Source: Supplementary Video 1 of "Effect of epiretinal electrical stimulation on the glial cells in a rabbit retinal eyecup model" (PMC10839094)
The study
The authors keep the back half of a rabbit eye alive in a superfused chamber (an eyecup, with the retina still attached to the eye wall), apply electrical pulse trains near the inner retinal surface through a transparent electrode, and examine the effect on the retina's glial cells: Müller cells, astrocytes and microglia.

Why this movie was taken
It is from initial experiments testing whether microglia could be labelled in the living animal for time-lapse imaging. A fluorescent lectin (Alexa 488 Griffonia isolectin B4, green) was injected into the eye of an anaesthetised rabbit; the eye was removed after 1 h. In rabbit retina this lectin labels microglia and a few blood vessels in the optic radiations. The retina here received no electrical stimulation. Single panel, confocal microscope, 40x water-immersion lens, 35°C. The printed clock runs from 0 to 30 min over 31 frames (about 1 min apart if evenly spaced). Scale bar 50 µm.

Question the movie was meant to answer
What do the labelled microglia and their processes do over time in unstimulated retina, and how well can they be followed with this label?

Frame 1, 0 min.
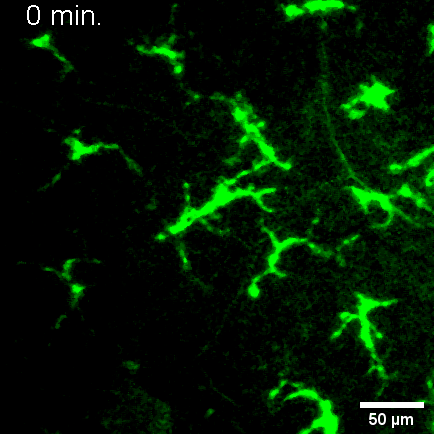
The cells in view are microglia, the retina's resident immune cells, labelled alive by isolectin B4, which binds galactose-bearing sugars on their surface. In retinal explants, resting microglia are known to keep their cell bodies in place while their processes move rapidly, sampling the tissue (PMC3026789). Extracellular ATP, acting through receptors such as P2Y12, can redirect those processes toward damage. This movie asks whether such surveillance can be followed without electrical stimulation, although "unstimulated" is not undisturbed: the eye has been injected, removed and opened, any of which may already have alerted the cells.

At the start, the microglia are spread through the tissue, mostly with branched arbors. Some are elongated, with one spanning roughly 100 µm, while others have a few stout, curved branches, and one process ends in a bulb. The large central cell and the upper central cell already look joined by a thin, continuous bridge, which could be contact or overlap in depth. One cell near the upper right is compact and star-shaped; it may be partly activated, or its branches may lie outside the optical section. The same limit, or uneven lectin access, could explain the dimmer, broken arbors on the left. The faint, thin strand is unidentified, perhaps a long process or a weakly labelled fibre. A single frame cannot yet reveal motility.

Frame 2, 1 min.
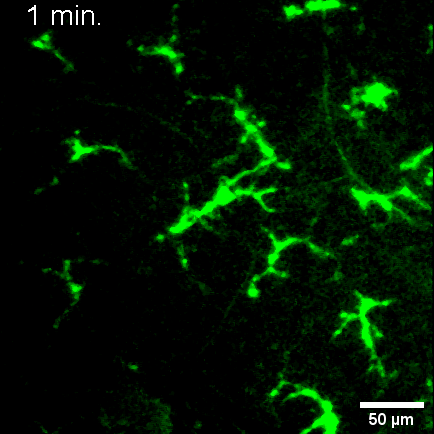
Over this first minute the microglia hold their cell bodies in place, and any change is confined to their processes, as expected of surveying rather than migrating cells. In the cell at the right, the hooked lower branch fades and the link toward its neighbour thins. Just above, the rod-like process loses its bulbous tip and ends roughly 8 µm shorter. The compact star-shaped cell has blunter points and a more broken fringe, with new fragments just above and below it.

These could be actin-driven retractions and extensions, but 8 µm in a minute is fast against a mean tip speed of about 2.4 µm per minute reported for microglia in brain tissue (PMC4634193). The whole field also dims by about 15% and fine branches fade across several cells at once, while faint strands appear or sharpen elsewhere, including a side branch meeting the thin strand. A slight focus shift therefore probably contributes, so only changes that persist or progress can be counted as motility. The thicker arbors remain easy to follow with the lectin.

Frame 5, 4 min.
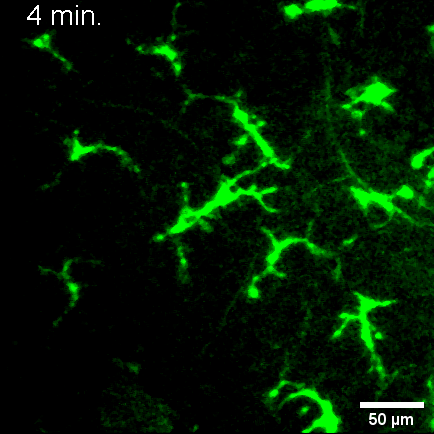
The microglia now show real process motility, with retraction and extension side by side while the cell bodies stay put. The rod-like process at the right edge regains most of its beaded tip at 2 min, so part of its first shortening was only apparent. It then loses about 13 µm by 3 min and keeps a rounded end about 16 µm short of its start. The loss lasts, but is too fast for ordinary tip withdrawal; the thin neck may have given way or left focus. Just below, the branch toward a neighbour also shortens into a bulb by 2 min, and the link then breaks. Membrane and cytoplasm probably pile up at these blunt ends as their actin support is dismantled.

Meanwhile, the topmost cell sends out a thin process, gaining about 10 µm at some 3 µm per minute, a typical microglial rate. The large central cell's downward process keeps its bright bead in place, but a faint outer branch, which slanted toward the cell below centre for up to 20 µm at 0-2 min, disappears. A blunt, faint end about 10 µm long replaces it in line with the shaft by 3 min, so the tip probably swung round or one branch replaced another.

Such opposed, local changes are hard to explain by one focus shift and fit surveillance, with no shared direction suggesting a damage signal. The hooked lower branch reappears. The star-shaped cell's fringe resolves into short processes, one of which leaves only a spot by 4 min, weakening the idea that it is truly branchless.

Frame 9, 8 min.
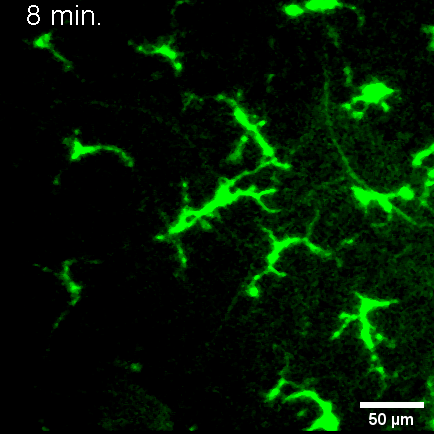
The microglia are now reversing and swapping processes while their cell bodies stay in place, so most branches look like temporary probes, not lasting growth. The large central cell's downward process loses its newly formed faint end and finishes roughly 10 µm shorter, its bright bead unmoved. The curved process of the cell to its left gives back about 6 µm and ends blunt. The topmost cell's thin process advances about 6 µm by 5 min, then draws back by 7 min.

The star-shaped cell gains a bright segment on its upper side, clearest at 6-8 min, where a fragment had shown at 1 min, while its left-hand process shrinks and the detached-looking spot below it disappears. Its compact shape therefore does not mean it is immobile. Actin assembly and disassembly are probably controlled separately in each branch.

The branched cell below centre shortens its hooked branch, while its thin upward branch becomes continuous by 8 min. Fragments already marked that branch's full course at 0, 3 and 4 min, so it has probably refilled or come into focus and cannot be scored as growth.

The rod-like process has stopped withdrawing. Thinner arbors, such as the upper central cell's long side process, become beaded or broken, which could be withdrawal or drift out of the optical section.

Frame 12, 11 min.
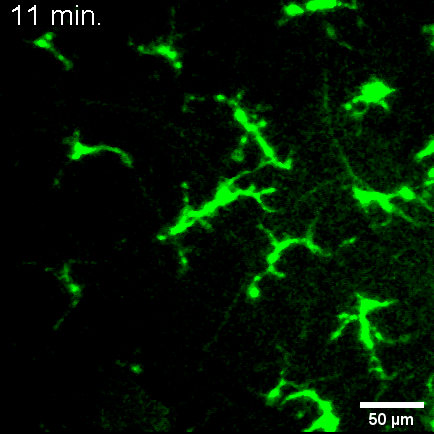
The microglia keep remodelling their outer branches around stationary cell bodies, and some probes prove very short-lived. The star-shaped cell's upper segment has mostly gone by 9 min and does not return, so it lasted only a few minutes. The cell below centre loses its hooked branch over the same interval. Elsewhere the balance reverses: the cell at the lower right lengthens a faint side branch by roughly 10 µm, within the usual microglial rate, the topmost cell's thin process gains about 10 µm by 11 min, and the lower end of the upper central cell turns up a short new tip by 10-11 min. The rod-like process resumes withdrawal after its pause, losing about 5 µm at under 2 µm per minute, a credible rate for tip retraction.

The upper central cell's fan-like side branch narrows to a beaded stalk with a small ring at its end. A membrane ruffle folding back could make this shape, as could an engulfing cup, but no target is visible to show phagocytosis. The thin bridge to the large central cell dims but stays continuous. The thick arbors and the bulb below centre change little, probably because a more stable cytoskeleton supports them.

The faint strand keeps its course as it dims, favouring a fixed fibre drifting from focus over a motile process.

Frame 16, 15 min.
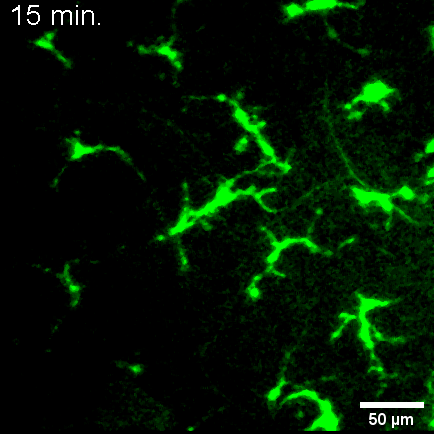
The microglia keep probing from stationary cell bodies, with steady growth in one process and lasting replacement of another. The topmost cell's thin process gains roughly 13 µm, over 3 µm per minute, and ends in a small swelling, so actin assembly is probably driving a sustained extension. In the right-hand cell, the hooked lower branch fades away from 12 min and a short, straight process stands in its place by 15 min, which suggests that the old branch was withdrawn or swung round as the new one formed.

The curved process of the cell left of the large central cell, blunt at 11 min, gains a thin tapering tip from 12 min. A faint trail already lay along that course at 10-11 min, so much of this apparent regrowth is probably an existing thin branch refilling or coming into focus.

The ring on the upper central cell fills in by 13 min, and the branch shortens to a stout club. This fits a collapsing ruffle; a closing engulfing cup remains possible, but no cargo is seen. The rod-like process dims and breaks near its end without that end moving, so this is not clear withdrawal.

The faint strand sharpens again along its old course, strengthening the fixed-fibre reading. The thinnest branches on the left still break up, so their loss cannot be told from focus drift.

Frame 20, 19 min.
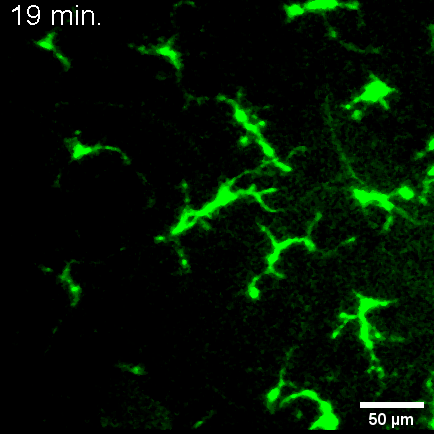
The microglia continue to shift single branches from cell bodies that almost all hold their places, so surveillance persists without becoming directed migration. A possible exception is the uppermost left cell, whose bright body has crept about 4-5 µm toward its process since the start. The topmost cell's thin process keeps advancing, gaining roughly 8 µm at about 2 µm per minute. The upper central cell's upturned tip, a faint upright spur at 15 min, bends outward into an arched, hooked probe, adding roughly 10 µm mostly between 18 and 19 min. Actin assembly at the tips probably drives both, though that last step is fast enough for focus to contribute. The same cell's club meanwhile shrinks steadily to a small bead near the shaft, further favouring a collapsing ruffle, although swallowed cargo would not show with this label. The right-hand cell's straight lower process stays where its hook had been. The star-shaped cell raises a short upper point by 18-19 min, at a different place from its earlier upper segment.

Below centre, the upward branch's bead stays put while its stalk fades and then refills by 18 min. This is probably thinning or focus drift, not growth. The left cell's curved process similarly breaks up and reconnects, so its dimming cannot be scored as retraction.

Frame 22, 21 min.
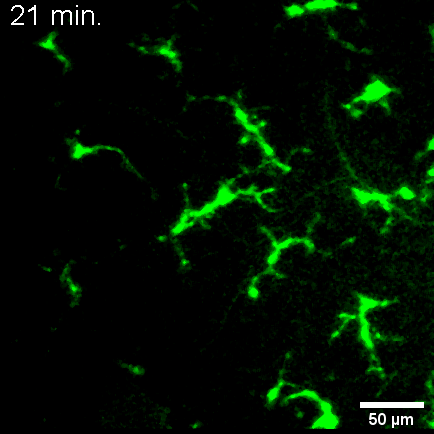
The microglia still hold nearly all their cell bodies in place and sample through single branches, but several probes now slow or stall. The upper central cell's hooked probe gains only about 4 µm, by 20 min, then holds while its tip swells slightly. The topmost cell's thin process, after its long advance, stops and ends roughly 5 µm shorter. Its actin growth has probably paused, though its stalk also dims.

Much of the remaining change is shared by the whole field, which dims by about a fifth to its faintest level at 21 min, so a focus shift probably contributes. The thin bridge between the two central cells becomes faint and beaded without being clearly cut, and the upper central cell's faint link toward the neighbouring cell above disappears. Below centre, the branched cell's side and upward branches fade without their ends moving. None of these is a secure retraction.

Against that dimming, the left-hand cell's curved process becomes continuous for another 15 µm or so, mostly within one minute. This is too fast for ordinary tip growth, and faint fragments already marked the far end, so an existing branch has probably refilled or come into focus.

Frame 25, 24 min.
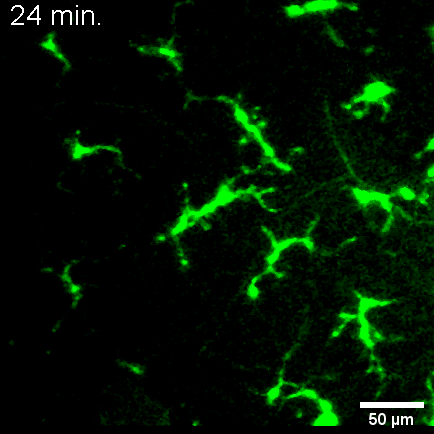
The microglia go on reworking their thin branches from cell bodies that mostly stay put, and probes that had stalled now partly come apart. The topmost cell's process breaks by 23 min, its continuous part ending about 20 µm shorter and an isolated spot remaining near its former tip. That stranded spot argues against simple tip withdrawal; the middle probably thinned or left focus. The left-hand cell's curved process likewise breaks up between 22 and 23 min, with fragments along its old course, strengthening the view that its earlier lengthening was refilling or focus. The bridge between the two central cells remains only a faint row of beads.

Other changes are clearer motility. The upper central cell's hooked probe stands up with a forked end by 23 min, then curls into a small knob by 24 min, probably through local actin turnover as it samples. The straight process that replaced the right-hand cell's hook thickens and lengthens even though the finest branches are fading, so it looks like a genuine stout branch. The uppermost left cell's bright body shifts another 2-3 µm toward its process, the one body that does not seem fixed.

Below centre, the faded upward branch returns with its end in place, confirming no retraction. A faint strand appears above the bottom cell too abruptly for ordinary growth, so focus drift still limits tracking of the thinnest branches.

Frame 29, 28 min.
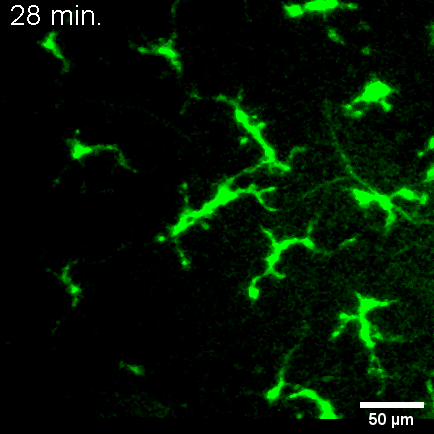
Two neighbouring microglia restore the bridge that has linked them since the start. The shaft of the upper central cell bulges at 25 min, and its side of the link thickens toward the large central cell by 27 min; by 28 min the bridge is continuous and about as bright as at 15 min. It follows the old course, where beads had persisted, so this is probably a thin established link refilling, with some real thickening at its base, rather than a first contact. It need not mean that the cells have fused.

The upper cell's curled knob also straightens by 26-27 min and bends into a hook again by 28 min, so its tip reshapes repeatedly, probably through local actin turnover. The star-shaped cell shortens its lower process by roughly 7-9 µm, mostly by 25 min, and it stays short. At the right-hand cell, the bulb draws out and rejoins the fragment beyond it, while the stout process that replaced its hook persists.

The faint strand now appears to run past that cell, strengthening the fixed-fibre reading. The left cell's curved process refills along its old course.

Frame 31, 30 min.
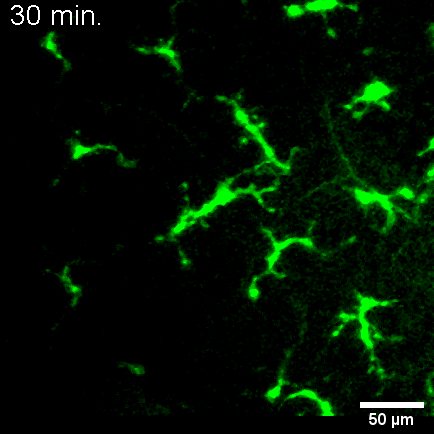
The microglia end the half hour much as they began it, with largely anchored cell bodies and restless tips. The bridge between the upper central and large central cells lasts through 30 min but becomes thinner and more beaded, as it has before, so it persists without broadening as fusion might. The upper cell's hook changes from an outward arch to an upright probe, and its neighbour raises a short faint tip nearby by 30 min. The left-hand cell's curved process trades its tapered end for a broader, curled one, probably a small actin-driven ruffle.

The topmost cell's stranded spot persists but does not rejoin: the stump on the cell's side shortens to its shortest since the process grew out, leaving a gap of about 16 µm. The proximal part may have withdrawn, or a thin stalk may lie out of focus; the spot could be a detached piece or a tip still attached. The bulb beside the right-hand cell again separates from its outer fragment, so that link remains uncertain.

Overall, the lectin reveals surveillance-like motility without directed migration. Stout processes can be followed for 30 min; the finest need depth information to separate retraction from focus drift.

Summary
Retinal microglia sample the tissue by extending and withdrawing single processes from largely fixed cell bodies, probably through local actin assembly and disassembly in each branch. The rod-like process at the right was about 16 µm shorter by 3 min, mostly after one sudden step, and withdrew about 5 µm more from 8 to 11 min. The topmost cell's thin process emerged by 4 min, advanced at 2-3 µm per minute from 11 to 19 min, then broke by 23 min and left an isolated spot. The star-shaped cell showed an upper segment that lasted from about 5 to 8 min. The upper central cell's fan-shaped side branch shrank steadily to a bead by 19 min, and its lower tip became a hook that was repeatedly reshaped to 30 min. The right-hand cell lost its hooked lower branch from 12 min and kept a stout, straight process in its place. A thin bridge joined the two central cells from the start, became faint and beaded at 21 to 24 min, and was restored by 28 min. Stout arbors changed little, and no shared direction of movement appeared.

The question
The movie answers this partly. It clearly shows unstimulated microglia remodelling processes at a few µm per minute without directed migration (8 to 11 min for withdrawal, 11 to 19 min for extension, 23 to 30 min for tip reshaping). These rates resemble the mean tip speed of about 2.4 µm per minute reported in brain tissue (PMC4634193). Lectin labels bodies and stout branches well enough to follow for 30 min, although the whole field is about 30% dimmer at the end and faintest at 21 min. It cannot reliably score the finest branches: several fade and refill along the same course, including the left cell's curved process and the upward branch below centre. Jumps above about 8 µm in one minute are also suspect. The image edge creeps inward, suggesting drift correction, so fixed position means relative to neighbours. Without a stimulated comparison or depth data, normal surveillance cannot be separated from responses to injection and dissection.

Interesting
The bridge between the two central cells thins and recovers along nearly the same course. Microglia may maintain or revisit an established contact, or a thin branch may simply leave focus while the field dims. Confidence is low to moderate; fast z-stacks with two-colour mosaic labelling would show whether the membranes really part and meet.

Some end bulbs persist while other tips turn over: one below centre lasts all 30 min without moving, and one beside the right-hand cell is present from 2 min. They could be stable adhesions, stored membrane or phagocytic compartments. I am confident they persist, but not of their function; actin, lysosome and cargo labels could distinguish these.

The uppermost left cell's bright body shifts roughly 7-8 µm toward its process by 24 min, while neighbouring bodies move much less, and its trailing edge draws in steadily by about 11 µm over 30 min. This could be slow body movement, withdrawal of a trailing process, or a changing optical section. Confidence is moderate that the shift is real and low for its cause; nuclear labelling with depth imaging for several hours would test it.

